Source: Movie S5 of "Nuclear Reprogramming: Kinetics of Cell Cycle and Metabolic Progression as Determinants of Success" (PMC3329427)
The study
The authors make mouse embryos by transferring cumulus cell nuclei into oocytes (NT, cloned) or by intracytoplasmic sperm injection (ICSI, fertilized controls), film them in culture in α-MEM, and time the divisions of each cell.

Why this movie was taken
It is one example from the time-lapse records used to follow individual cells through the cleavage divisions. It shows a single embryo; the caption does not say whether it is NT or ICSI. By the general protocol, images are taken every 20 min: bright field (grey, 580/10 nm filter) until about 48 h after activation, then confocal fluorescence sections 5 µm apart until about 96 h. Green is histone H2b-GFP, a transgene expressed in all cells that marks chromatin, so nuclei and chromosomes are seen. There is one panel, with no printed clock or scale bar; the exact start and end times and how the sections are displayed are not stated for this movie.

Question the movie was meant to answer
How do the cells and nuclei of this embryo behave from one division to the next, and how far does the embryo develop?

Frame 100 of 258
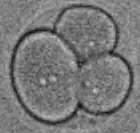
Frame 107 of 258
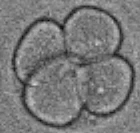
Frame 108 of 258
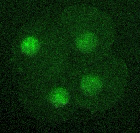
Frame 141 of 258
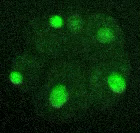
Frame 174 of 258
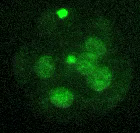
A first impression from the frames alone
Two non-sister blastomeres fuse and pool their genomes on one bipolar plate. Seen: the cytoplasmic lobes merge at 128-134. Both nuclei leave their cell centres and abut by 132-133, then condense together at 138, share one long plate at 139 and give only two large chromatin masses at 140. Established: cleavage-stage mouse blastomeres build spindles without centrioles, and binucleate daughters of failed cytokinesis would be sisters. These cells came from different two-cell blastomeres, so failed cytokinesis does not explain the event. Inference: acentriolar spindle assembly may let a doubled genome form one bipolar spindle instead of a multipolar one. The meeting of the nuclei resembles microtubule-driven pronuclear congression. The background mentions no fusion, and it would turn an embryo into a diploid-tetraploid mosaic and corrupt division-timing data.

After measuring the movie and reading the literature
Two non-sister embryo cells fuse, then divide once
In one four-cell mouse embryo, two neighbouring cells that are not sisters merge into one, gather their chromosomes on a single division plate and give two daughters with more chromatin than normal, which is what the paper's own caption for this movie says.

The event is real, but it is the stated subject of the movie. It is one event in one embryo. Three tests cannot be run here: there is no membrane marker, no separate sections and no calibrated DNA signal. Tetraploidy and the mechanism therefore stay inferred.

In bright field the right cell of the two-cell embryo cleaves at frame 87 and the left at 107. The two lower nuclei that later meet come one from each, so they are cousins, not sisters. Until 130 they sit 34-44 pixels apart in separate lobes. At 131 they are 31 pixels apart and the notch between lobes is gone; by 133 they are 25 apart, in contact. The signal dip between the lobes, 0.81-0.87 before, disappears at 131-134 (1.02, 0.98), though it reads 0.86 again at 135-136. Fusion therefore falls in the 130/131 interval, later than the reader proposed.

The nuclei stay distinct to 137, form one mingled mass at 138, one long plate at 139 and two masses at 140. Both daughters divide again. With equal apertures the daughters carry 1.57-1.69 times the signal of the upper-left cell's daughters and 1.94-2.19 times that of the in-focus upper-right daughter. Other cells show sums drifting by about 30% across division, so this agrees with doubling without proving it.

Movie S2 supplies a useful control. Two nuclei there look joined for many frames, but one divides alone while the other stays rounded, so they are stacked cells. The present pair condenses together. Movie S4 shows the other rival, sisters left in one undivided cell. None of the three other movies opened showed a clear non-sister fusion, but S2 and S3 were only sampled.

The legend of Movie S5 states that the bottom two nuclei, 'which are not sister nuclei, fuse', that the daughters are tetraploid and that the embryo forms a blastocyst. Figure 1B shows what appears to be the same event with membranes drawn, and the paper reports fusions in NT and ICSI embryos. The reader's added idea, a doubled genome on one bipolar spindle without centrioles, is already shown in tetraploid mouse embryos (PMC6811537). Laser fusion inside four-cell embryos is compatible with blastocyst formation (PMC3515590).

Cause, nuclear transport and spindle mechanism are untested here. What is left is a small timing detail: the fused cell divides between its partners' sisters, as expected of a shared cytoplasm. Interest is low.

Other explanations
1. Failed or reversed cytokinesis of sisters: against, the cells come from different two-cell blastomeres and stay in separate lobes for 23 frames (108-130); S4 shows that defect. About 1%.
2. Overlap of two separate cells in projection: this does happen. In S2 two stacked nuclei look joined at 108-135, but there one cell divides at 137-139 while the other stays rounded. In S5 both nuclei condense together into one plate and two masses. About 2%.
3. Fused cell with two plates hidden in different sections: against, only two daughter masses, each with more signal than a normal daughter. About 1%.
4. Trigger (light, handling or spontaneous): cannot be told.

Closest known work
PMC3329427 (source, opened): the same event and same conclusion; nothing central is left as new.
PMC6811537 (opened, passages): tetraploid mouse blastomeres assemble bipolar spindles without centrioles; in binucleate cells two spindles usually fuse before anaphase. This already covers the reader's spindle idea; it differs in how the cells became tetraploid.
PMC3515590 (opened, passages): laser fusion of two blastomeres within four-cell mouse embryos, 25 of 32 reaching blastocyst; same stage, but induced.
PMC7290713 (opened, passages): electroporation-induced fusion at the two-cell stage gives tetraploid embryos; induced, earlier.
PMC5945782, PMC6972754: search entries only, not opened.

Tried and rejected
Sister failure: rejected by lineage and S4. Overlap: rejected by comparison with a real overlap in S2. The first 1.9-fold ratio was withdrawn for unequal apertures and re-measured. Notch depth is too noisy to stand alone. TR's dim daughter was excluded from ratios. S2 and S3 were sampled, not tracked. Searches 19-21, 32, 33 gave no title about spontaneous non-sister fusion; this is not evidence of absence.

